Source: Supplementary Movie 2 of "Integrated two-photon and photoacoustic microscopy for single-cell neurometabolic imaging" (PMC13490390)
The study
The authors combine two-photon microscopy (neuronal calcium) with photoacoustic microscopy (haemoglobin, oxygenation and blood flow) to film neurons and red blood cells together in the cortex of awake, head-fixed GCaMP mice.

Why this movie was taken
To test the method with a natural stimulus. A brush deflects the whiskers at 4 Hz for 5 s, ten times, 40 s between trials; barrel cortex, one mouse, about 2.5 frames per second, clock in seconds. Top left: GCaMP fluorescence (green, calcium) and photoacoustic haemoglobin signal (red), nine neurons circled (N1–N9). Top middle: oxygen saturation (sO2), blue 0% to red 100%, with flow arrows; A arterioles, V venules, C capillaries. Top right: sO2-coloured kymograph, position across, time down. Scale bars 50 µm (images), 150 µm and 50 ms (kymograph). Traces: calcium per neuron (green); change in diameter (D), flow speed (Vf), volumetric flow (CBF), sO2, haemoglobin (CHb), oxygen flux (fO2), oxygen release (rO2) and extraction fraction (OEF), for arterioles (red), venules (dark blue), capillaries (light blue) or whole field (grey). Green bars mark stimulation.

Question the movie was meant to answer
Do neuronal calcium, blood flow and oxygenation change with whisker stimulation, in which cells and vessel types, and when?

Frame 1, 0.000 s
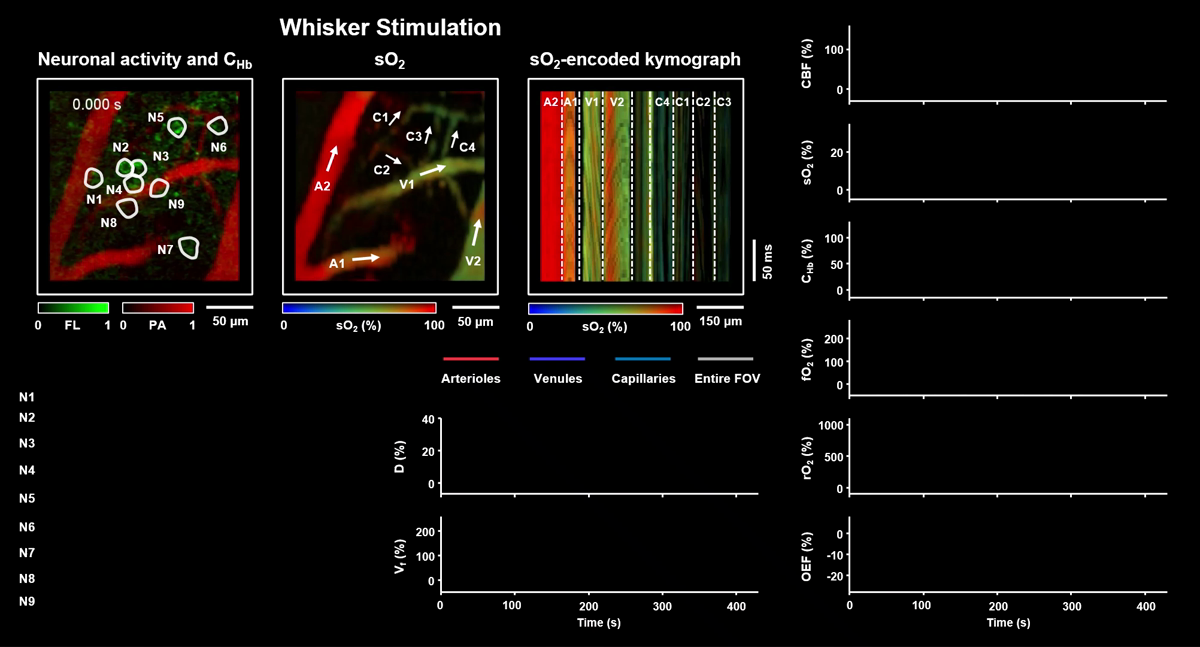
This patch of barrel cortex turns whisker touch into neuronal firing and must match that firing with oxygen. Whisker input reaches it through the brainstem and thalamus. When its neurons spike, calcium enters and GCaMP brightens, and restoring the ion gradients costs ATP. Cortex stores little oxygen, so it relies on red cells arriving through arterioles, unloading mainly in capillaries and leaving by venules. In other work, active neurons, interneurons and astrocytes signal to smooth muscle and pericytes; arterioles then dilate and flow usually rises more than oxygen use. The brush will test whether that sequence occurs here, and in which cells and vessels.

For now the network appears to be at rest. The nine circled neurons show only faint GCaMP fluorescence, slightly stronger in N5 and the N2–N3 pair, consistent with low calcium. Haemoglobin carries the expected oxygen gradient: A2 is nearly saturated, A1 somewhat lower, V1 and V2 intermediate, and the thin capillaries C1–C4 dim and mostly low to intermediate. A1 has probably already lost some oxygen through its wall. Slanted kymograph streaks, clearest in V1 and V2, show red cells moving. The traces are still empty, so this single frame sets no baseline for change.

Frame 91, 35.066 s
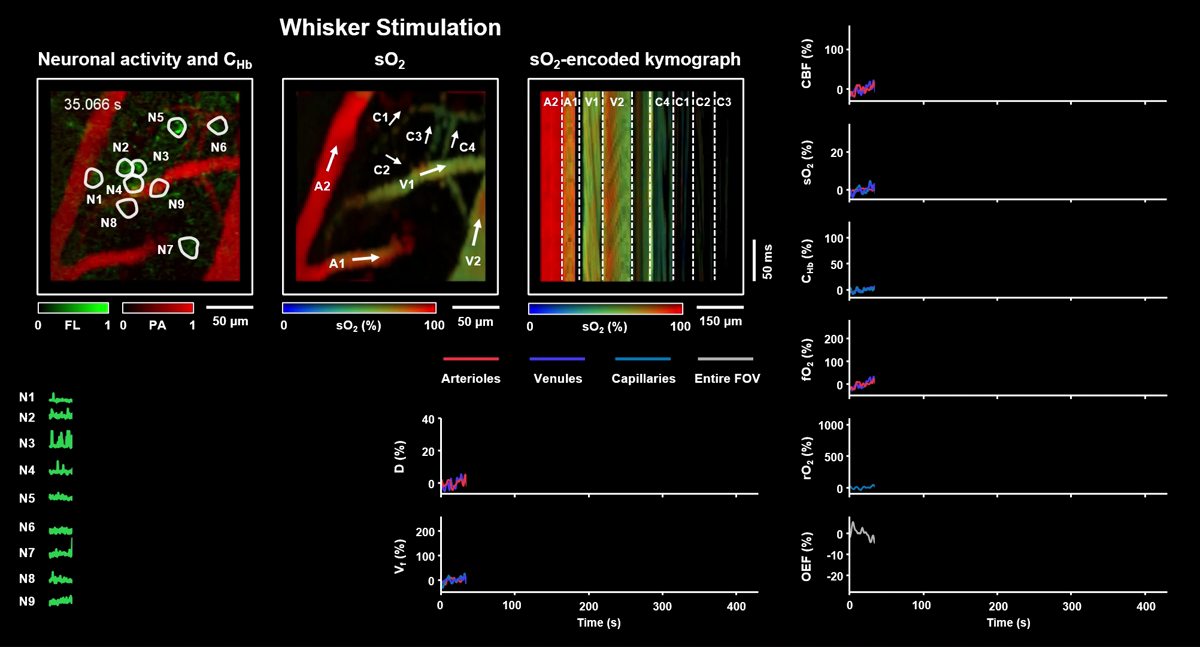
The network is awake and firing spontaneously, so "at rest" in the first note should mean unstimulated, not silent. No stimulation bar has appeared, yet N3 produces repeated large calcium transients, N1 one early transient and N4 a few scattered ones. N7 jumps only at the very end, while N5, N6 and N9 stay nearly flat. These mostly uncoordinated transients probably reflect bursts of spikes driven by ongoing cortical input, perhaps including the animal's own small whisker movements.

The vessels also fluctuate: arteriole and venule diameters vary by only a few percent, and flow speed and CBF drift modestly upward. OEF falls from about +5% to −4% as venous sO2 edges up, so supply is slightly outpacing oxygen use. Vasomotion or changing arousal could explain this; N3's repeated firing brings no obvious matching vascular surge. This variability is the baseline that any whisker-evoked response must exceed.

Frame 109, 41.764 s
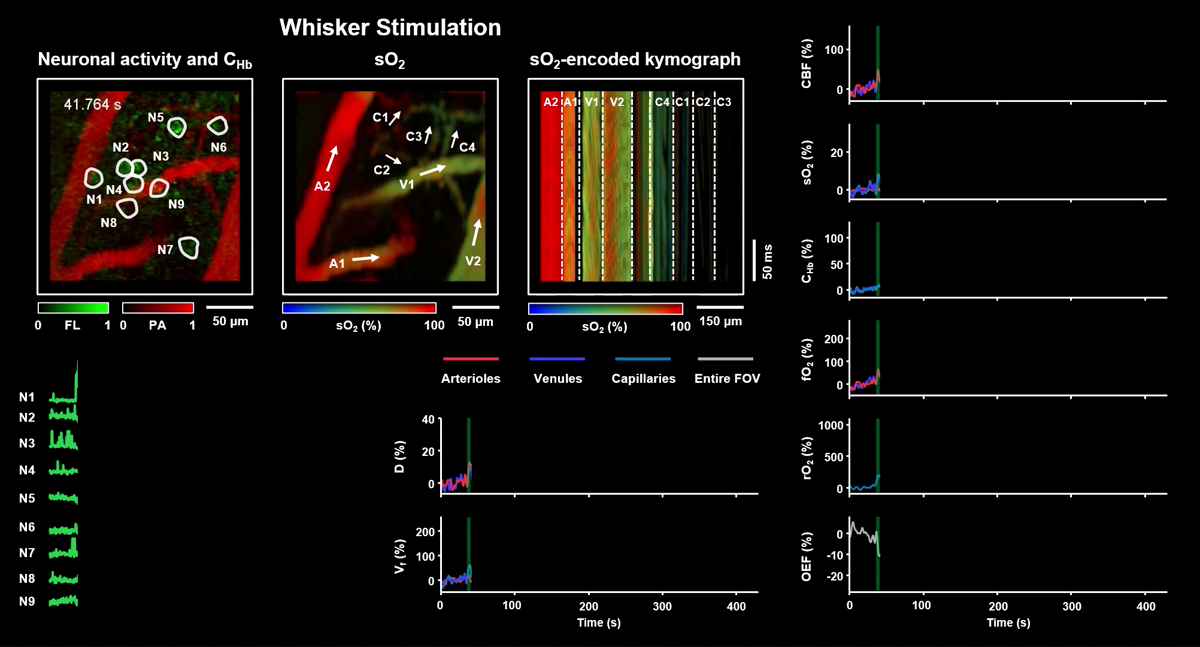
The first brush trial, beginning just after 35 s, drives a selective neuronal response followed by a surge in oxygen supply. N1 brightens strongly within about 1 s and stays bright late into the stimulus, then dims once the brush stops, suggesting calcium entry during repeated spiking followed by clearance. An uncircled patch of tissue between the end of A1 and N7 also brightens at onset, to nearly three times its resting level, and fades by brush offset; it is probably neuropil or a cell just out of focus, so N1 is not the only responder. N7 stays dark during touch, its bursts having come at about 31 and 35 s, before or right at onset. The other circled neurons show no sustained response, in keeping with the sparse touch coding known in upper barrel cortex [PMC7616379].

The vessels respond later: A2 starts to widen 1–2 s into the brush, and by the end diameter is up about 10%, capillary flow speed about 60% and CBF about 40%, probably as smooth muscle relaxes. Capillary oxygen release rises roughly 200%, yet venous sO2 gains several percent and OEF falls to about −10%, so delivery outpaces consumption. Small upward drifts preceded the brush, and one trial cannot exclude arousal or movement.

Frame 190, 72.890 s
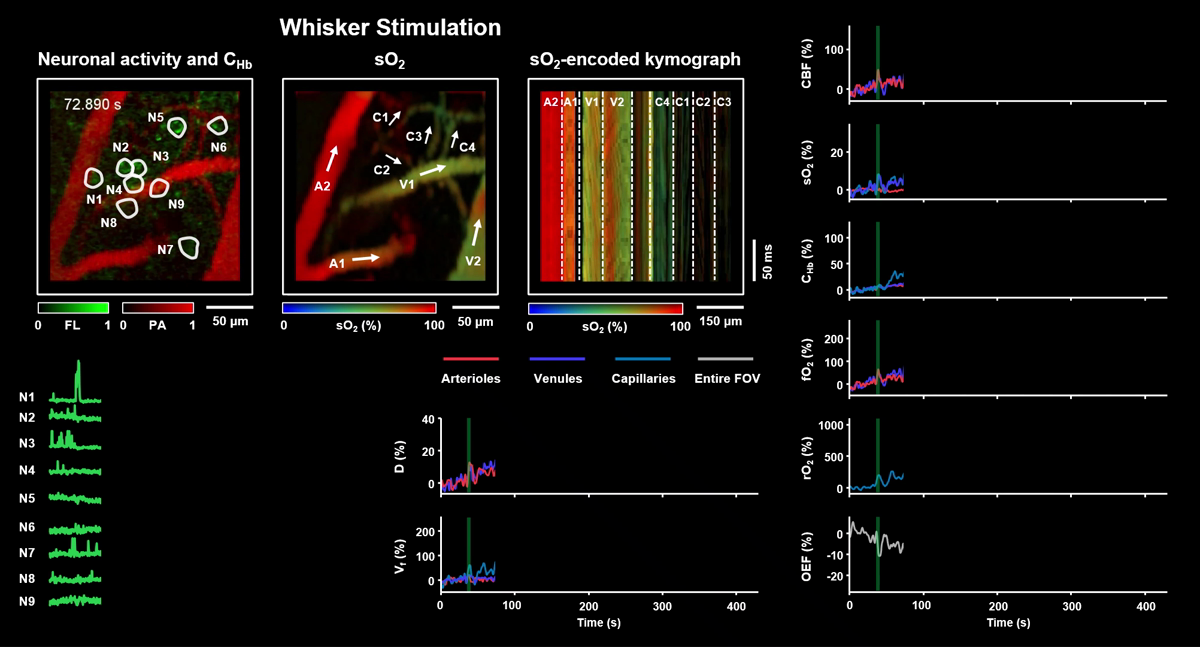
With the brush gone, the neuronal response shuts off and the oxygen supply surge fades, but the vessels do not settle at their starting state. N1 returns to baseline within a few seconds and stays there, as expected when its firing stops and calcium is pumped out. N3 becomes quiet after its earlier bursts, whereas N7 fires two isolated transients without touch, further evidence that its activity is spontaneous.

CBF, capillary flow speed and oxygen release fall over about 10 s, and OEF recovers towards zero. All then reverse without another brush: diameter returns to roughly 10%, capillary speed peaks near 70%, oxygen release exceeds 200% and OEF falls again. Arteriolar and venular speeds barely change, so their CBF gain comes mainly from widening. Capillary CHb climbs about 30%, probably because more red cells are entering. Slow vasomotion, arousal or activity in uncircled cells could drive this second rise, which weakens attribution of the first surge to touch alone.

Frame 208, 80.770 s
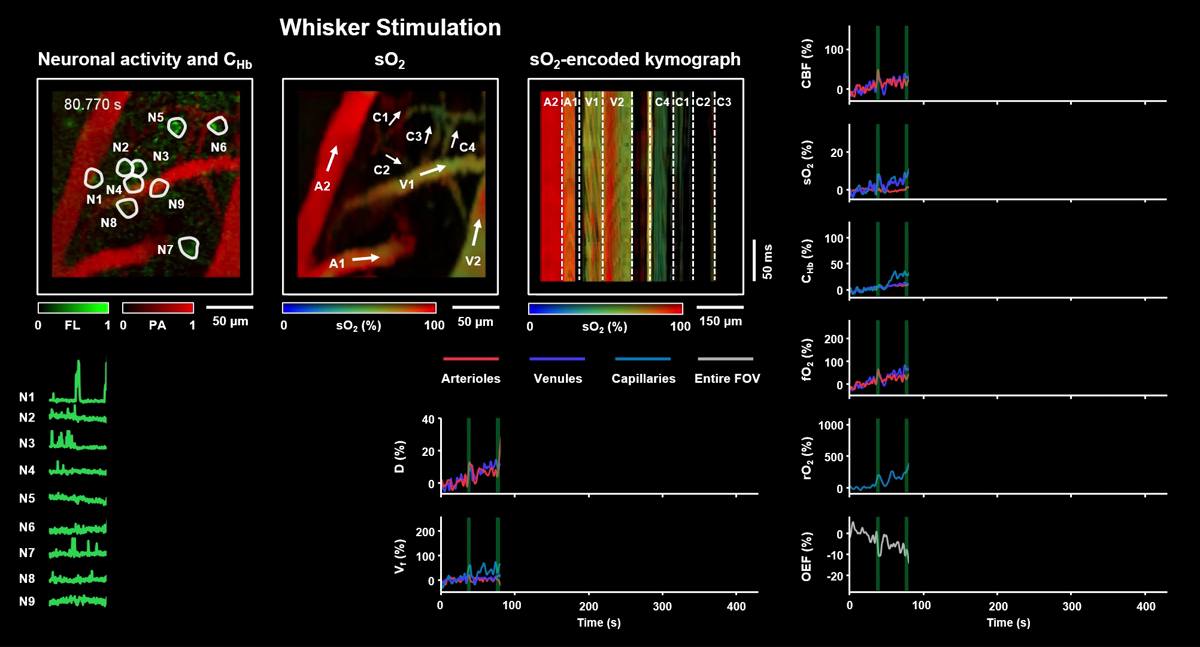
The second brush trial drives N1 again, which makes its link to touch much more convincing. N1 is dim as the brush starts, bright about 1.5 s later, still bright near the end and dim again about a second after the brush stops, as expected if calcium entry during spiking gives way to clearance. The uncircled patch beside the end of A1 brightens again early in the brush, so it too repeats. N6 gives one transient right at the end of the stimulus; N7 and the other circled cells stay quiet.

The vessels begin this trial already raised, so the extra response is smaller against that background. Oxygen release nonetheless climbs from about 200% to 350% or more, venous sO2 reaches nearly +10% and OEF falls to about −14%: supply again outpaces use. Diameter jumps late to nearly 30%, but CBF, which should scale with cross-sectional area, reaches only about 40% so far with little change in arteriolar speed. The widening is real, since A2 itself grows broader, though the tissue also shifts then and movement may add to the measured size.

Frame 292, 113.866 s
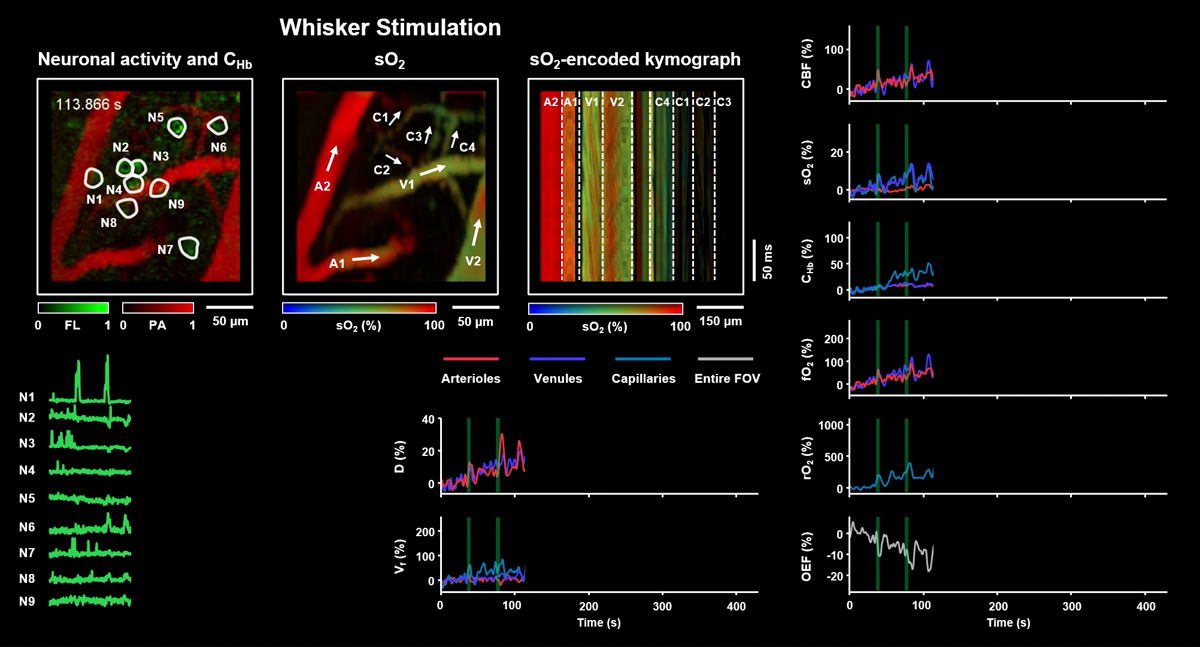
The second touch response peaks just after the brush stops, then fades, before another supply surge appears without stimulation. N1 quickly returns to baseline as calcium clears, while arteriolar diameter reaches about 30%, CBF about 60% and OEF about −17%. The 40% CBF in my last note was therefore still rising. Falling OEF and higher venous sO2 support genuine oversupply, although CBF cannot independently confirm dilation because it is calculated partly from diameter.

The arterioles narrow over several seconds but widen again to about 25–30% near 106 s. Venular CBF reaches about 70%, capillary CHb about 50%, and OEF about −18%, while N1 stays quiet. Capillary speed and oxygen release remain below their post-brush peaks, so the unstimulated surge does not simply repeat the touch response. N6 fires transients near both dilations; shared arousal, movement or local network activity could link them. N1 tracks touch better than the vessels do.

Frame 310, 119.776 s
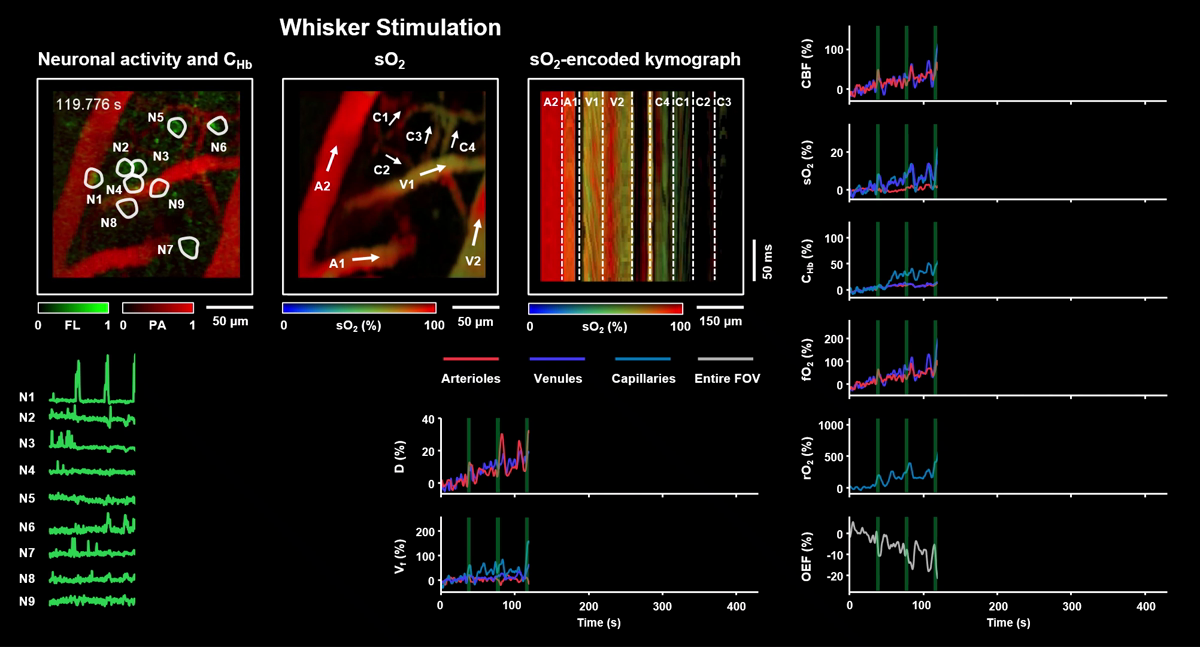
The third brush trial produces the strongest oxygen-supply surge so far, although N1's calcium response is about as large as before. N1 is dim at onset, brighter about 1 s later, bright through most of the stimulus and dim again as it ends, so it is now a reliable touch responder across three trials. The uncircled patch near A1 brightens again, more weakly. N6 also fires during the brush, but it has fired without touch too, so this may be chance or a shared change in arousal.

Blood in V1 visibly gains oxygen from about 2 s into the brush, as A2 widens and after N1 brightens. By the end, capillary sO2 is up about 20% and venous sO2 about 15%, arteriolar diameter over 30%, capillary speed about 150% and oxygen release over 500%, while OEF reaches about −21%. Faster red-cell transit probably carries more oxygen into the tissue while each cell gives up a smaller fraction. Arteriolar speed barely changes, so dilation probably drives most of that inflow. N1 therefore does not set surge size alone; uncircled cells, arousal or whisking may amplify it.

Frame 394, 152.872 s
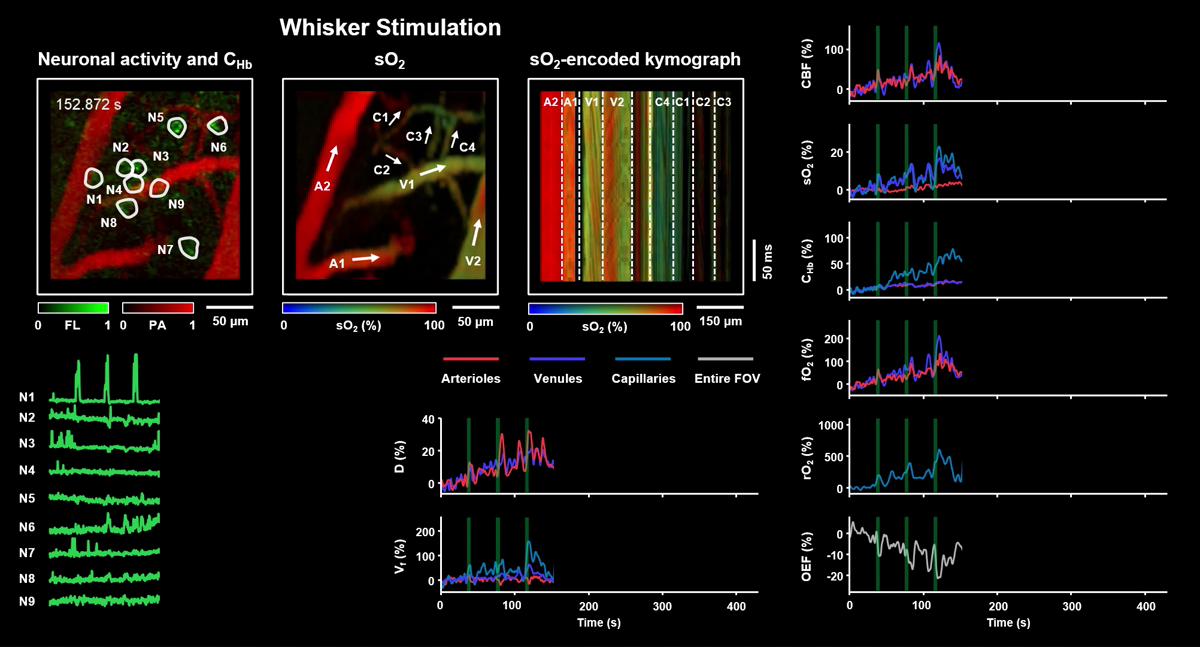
The third touch response decays in stages: N1 switches off first and the extra oxygen supply fades over the next 30 s. N1 returns to baseline within seconds as firing stops and calcium clears. Oxygen release peaks just after the brush, near 600%, then falls to below 200%, while capillary speed drops steeply from about 150%. This time venular speed also rises, to about 60%, so faster drainage adds to venular CBF, which exceeds 100%.

The decline is interrupted without touch. Near 129 s capillary speed rebounds to about 115% with a modest dilation, and near 138 s the arterioles dilate again, to about 28%, V1 regains oxygen and OEF dips to about −14%. These waves probably reflect vasomotion or arousal. N6 fires repeatedly while N1 stays quiet, and its fluorescence then climbs and holds about 40% above its earlier level, suggesting sustained calcium entry or a slow focus change at that cell. N3 fires once more at about 148 s, 5 s before the next brush.

By the end, dilation and CBF have largely subsided, OEF has recovered to about −5 to −8% and C4 looks less oxygenated. Capillary CHb peaks near 75% and eases to about 60%, so red-cell content in these capillaries stays high.

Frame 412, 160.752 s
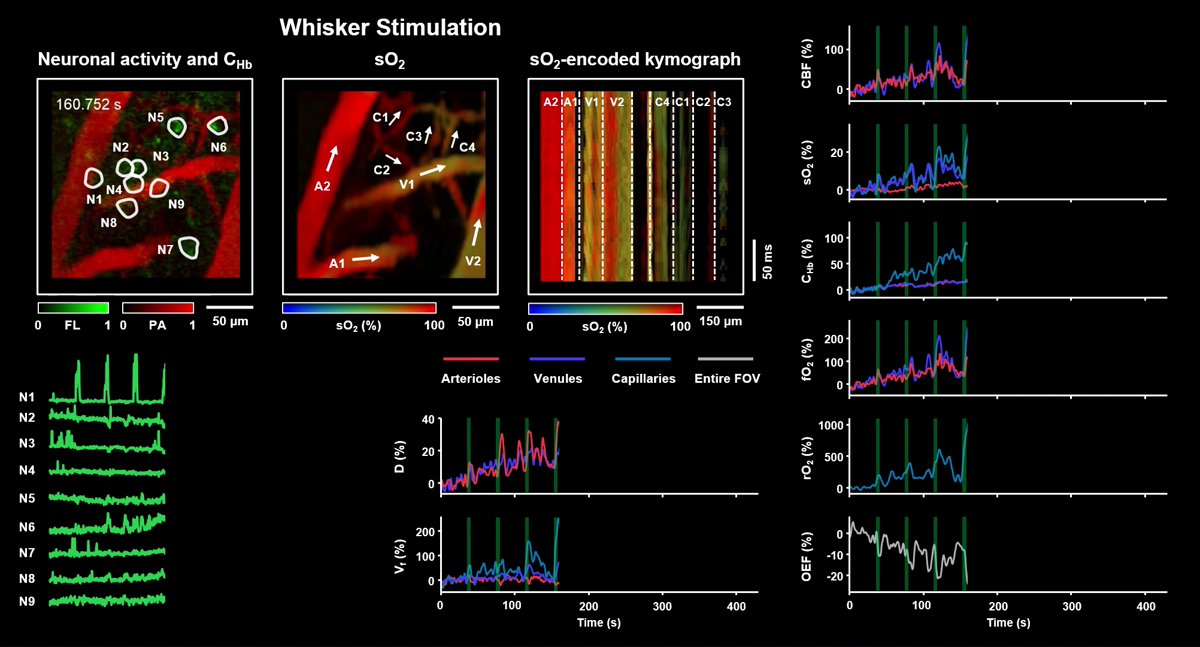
The fourth touch again switches N1 on first, and the vessels then mount the largest oxygen-supply surge so far. N1 is still dim just after the brush starts, bright about 2 s in and dim again about a second after it stops, so its on-off calcium response now repeats over four trials. The uncircled patch near A1 lights up briefly at the start. N2 and N3 dim as the arterioles widen, as in earlier surges; blood absorbs light, and dilation is known to darken neurons in two-photon images [PMC12119086], so this need not mean inhibition.

A2 widens from about 2 s into the brush. Blood in V1 gains oxygen during the second half and keeps gaining afterwards, and C4 also becomes better oxygenated. Within about 3 s of brush offset, capillary sO2 is up more than 25% and venous sO2 about 18%, arteriolar diameter nearly 40%, capillary speed over 200% and venular CBF about 130%, with OEF near −24%.

Oxygen release near +1000% probably reflects fast flow in the few measured capillaries, not a tenfold rise in tissue metabolism. The surge outgrows trial three although N1 does not, again suggesting contributions from uncircled cells, arousal or whisking.

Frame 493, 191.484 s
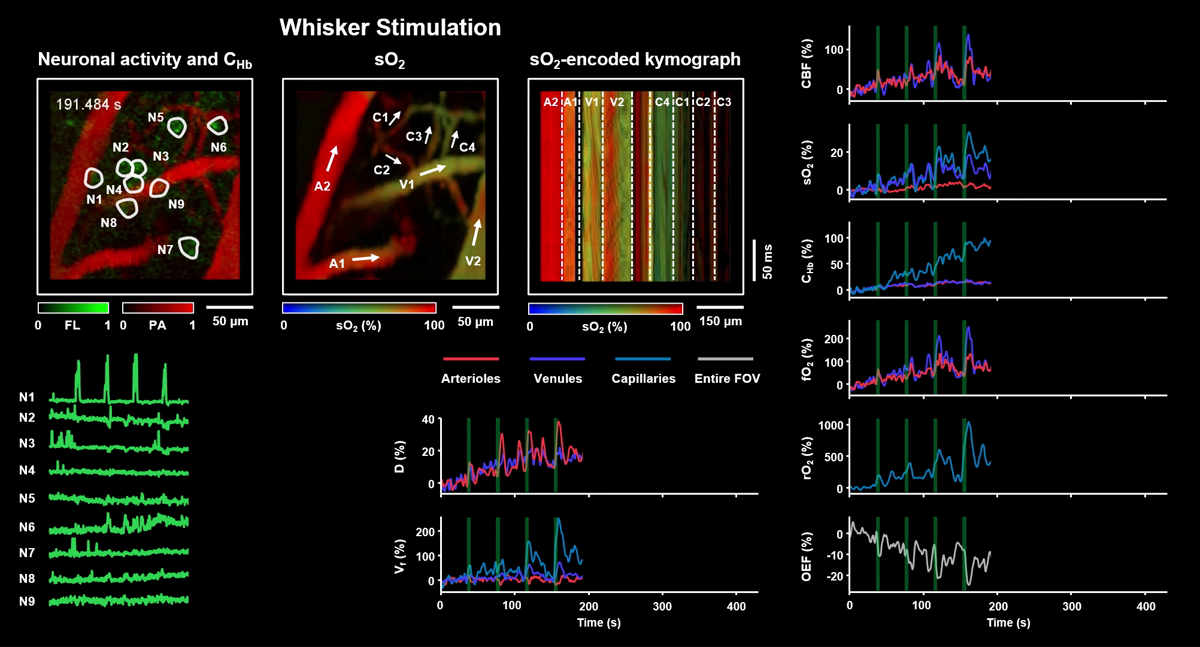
The fourth supply surge peaks a few seconds after the brush and then collapses, showing a brief response on top of a slow rise in perfusion. N1 stays dim once its calcium clears, while arteriolar dilation falls from nearly 40% to about 15% within roughly 10 s. Capillary speed drops from about 250% and oxygen release from just above 1000%.

Near 175–183 s, without touch, oxygen release rebounds to about 700%, capillary speed climbs again to about 130% and OEF dips to about −17%. Arterioles widen only moderately, from about 14% to 22%, so the capillaries dominate this wave, probably through altered red-cell routing or upstream inflow outside the field. N6 holds its raised fluorescence with only small fluctuations on top, weakening its link to these episodes.

The largest sO2 gain, peaking near 30%, is capillary, with venules gaining less. Capillary CHb approaches 100% and arteriolar CBF stays about 45% up, so vessels will meet the next touch already raised.

